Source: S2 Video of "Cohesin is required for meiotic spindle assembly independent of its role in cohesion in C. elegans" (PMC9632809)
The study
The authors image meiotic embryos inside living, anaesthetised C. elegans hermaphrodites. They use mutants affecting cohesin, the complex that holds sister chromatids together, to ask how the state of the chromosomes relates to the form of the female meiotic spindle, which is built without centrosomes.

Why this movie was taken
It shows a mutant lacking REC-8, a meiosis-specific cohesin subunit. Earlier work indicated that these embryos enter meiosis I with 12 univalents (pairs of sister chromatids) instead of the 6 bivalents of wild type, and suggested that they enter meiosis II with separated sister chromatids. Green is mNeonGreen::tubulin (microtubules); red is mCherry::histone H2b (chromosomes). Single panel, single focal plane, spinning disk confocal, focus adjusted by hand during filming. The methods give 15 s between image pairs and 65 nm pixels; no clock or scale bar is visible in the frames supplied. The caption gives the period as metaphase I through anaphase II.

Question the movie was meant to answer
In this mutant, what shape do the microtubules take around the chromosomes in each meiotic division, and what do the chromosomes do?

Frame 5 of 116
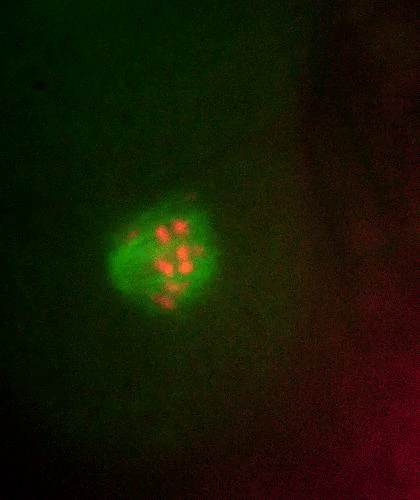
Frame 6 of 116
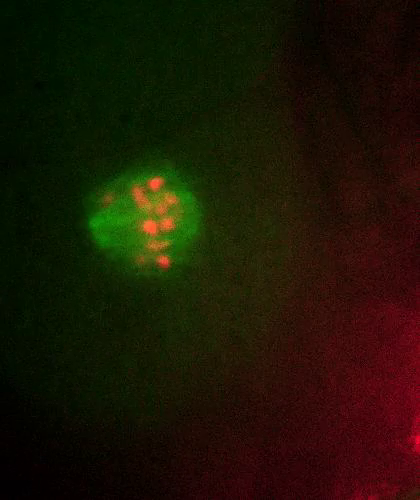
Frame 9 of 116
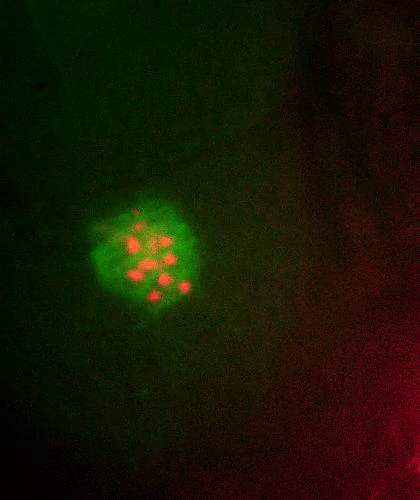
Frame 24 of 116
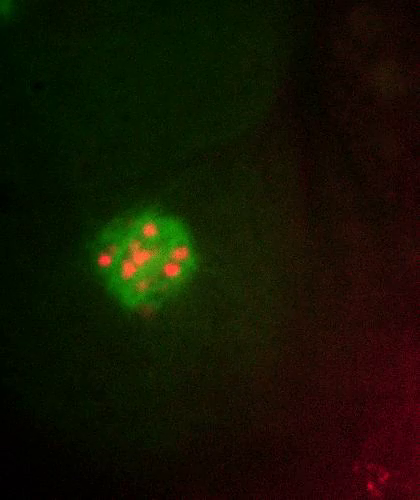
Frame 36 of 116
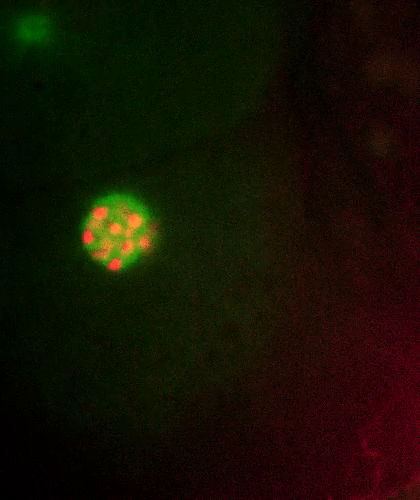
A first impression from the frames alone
One egg builds an ordered MI spindle but only a diffuse mesh in MII. Seen: in frames 4-24 tubulin fibres run roughly parallel with the univalents in a loose band across them, and in frames 40-47 microtubules fill the space between two separating sets. In frames 60-83 tubulin gathers around the retained chromosomes with no lasting poles, parallel fibres or plate, for more than five minutes. Inference: the same cytoplasm, tubulin and motors were competent minutes earlier, so the change more likely lies in the chromosomes. Separated sister chromatids may still nucleate microtubules but fail to sort them into poles, for example because they lack a sister interface that recruits Aurora B/CPC. Caveats: MII is also a different cell-cycle stage with half the chromatin, and an end-on view is not excluded.

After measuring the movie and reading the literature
Second-division spindle loses its poles without cohesin
In one filmed worm egg lacking the cohesin subunit REC-8, the first division builds an aligned microtubule spindle but the second builds only a cloud with no clear direction, which is the result the authors published this movie to show.

First, what this movie cannot show: it has one plane, one embryo and no marker of poles, cohesin or Aurora B. The cause is therefore taken from the paper, and an end-on or defocused view is not excluded by these pixels alone. Two measurements lean that way. Late MI (frames 31-46) scores as low as MII, and strong artificial blur (4-6 px) brings MI down to 0.16-0.09.

The described change is nevertheless there. In MI, microtubules share a stable direction: coherency 0.39, with 28 of 28 frames above the isotropic limit of 0.20. In MII the value is 0.12, with 3 of 21 frames above it. The split survives every mask and scale setting tried. Chromosomes form a loose band in MI and no plate in MII. MII directions are not fully random over time (resultant 0.64, random limit 0.37), so a weak bias may persist. Noise, size and moderate blur do not explain the difference, and chromosome-sized holes remain visible in the MII tubulin. Brightness cannot be compared because the display gain changes at frame 47.

The three other movies fit, one embryo each. The control is ordered in both divisions (64 of 64 and 51 of 52 frames). The quadruple cohesin mutant is disordered in both (8 of 45 and 6 of 41 above the limit). spo-11 rec-8 repeats the change (42 of 45, then 4 of 42), with saturated tubulin.

The source paper reports exactly this and cites this video. Its pole marker ASPM-1 settles the view-angle question with z-stacks: 8/8 rec-8 MII spindles apolar, 7/7 MI bipolar. On mechanism, Aurora B on rec-8 chromosomes falls from 10.30 to 2.66, cohesin is gone from spo-11 rec-8 MII chromatids, and bir-1 embryos with intact bivalents are disorganized in 14/14.

The first reader was right to look to the chromosomes and Aurora B. The missing sister interface is not what the data favour: spo-11 rec-8 embryos have about 24 separate chromatids in MI, yet 13/13 build bipolar spindles, attributed by the authors to remaining non-cohesive COH-3/4 cohesin, which tracks Aurora B chromatid by chromatid. How Aurora B promotes poles is open, and cohesin loss was measured in spo-11 rec-8 rather than in rec-8 alone.

A possible short polar attempt around frames 58-66 did not hold up: its axis swings from 167 to 95 degrees. Nothing established here is new, and I score it low.

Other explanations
1. End-on view or focal plane. For: single plane, hand-focused; late MI scores low; strong blur (sigma 4-6 px) brings MI down to 0.16-0.09; weak lasting axis bias in MII. Against: about 6 min without a clear axis; chromosome-sized holes resolved in MII tubulin; ASPM-1 8/8 apolar with z-stacks. Not excluded from this movie alone; as the main cause about 0.03.
2. Display, noise or size artefact. For: gain step at frame 47. Against: degraded MI without blur scores 0.41; MII frames hardly clipped; control MII ordered in 51 of 52 frames. About 0.02.
3. MII cytoplasm less competent. Against: control MII ordered (1 movie; paper 7/7); the quadruple mutant already fails in MI (1 movie; paper 10/10). About 0.02.
4. Loss of sister cohesion or interface as such. Against: spo-11 rec-8 MI 13/13 bipolar with separate chromatids; bir-1 14/14 disorganized with cohesion retained. About 0.03.
5. Too little chromatin. Against: control MII works with 6 univalents, while the quadruple mutant fails with 24 chromatids. About 0.01.
6. Cell-cycle failure. Against: the cloud shrinks on the normal schedule by the authors' account; the mask falls from about 4,000 px in frames 69-80 to about 2,500 px at frame 85, though refocusing contributes. About 0.01.

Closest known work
Nearest: PMC9632809 (source, opened): same genotype, same video, same description, mechanism tested. Nothing established is left as new.
PMC4174578 (passages opened): rec-8 sisters held by COH-3/4 separate equationally at anaphase I; the passages returned do not describe MII spindle shape.
PMC7253481 (passages opened): mouse oocytes also differ between MI and MII in what bipolarization needs, but MII is the more permissive stage and the factor is Prc1/Ndc80.
PMC13174702 (abstract only): Drosophila oocytes, HP1 and the CPC start acentrosomal assembly; different recruiter.
PMC5827026 (abstract only): Haspin and Aurora B on C. elegans oocyte chromosomes, about cohesion release.

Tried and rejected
MI vs MII brightness: dropped because of the gain step at frame 47. Mask aspect ratio: does not separate stages, rec-8 MI is 1.0-1.4 in this plane. Coherency as proof of apolarity: rejected, since late MI and strongly blurred MI also score low. Transient polar attempt in frames 58-66: tested, axis not stable. Complete chromatid counts: a single plane shows only 5-7 spots in MII. Tests that cannot be run here: z-stacks, pole markers and Aurora B in this embryo; a second rec-8 movie.

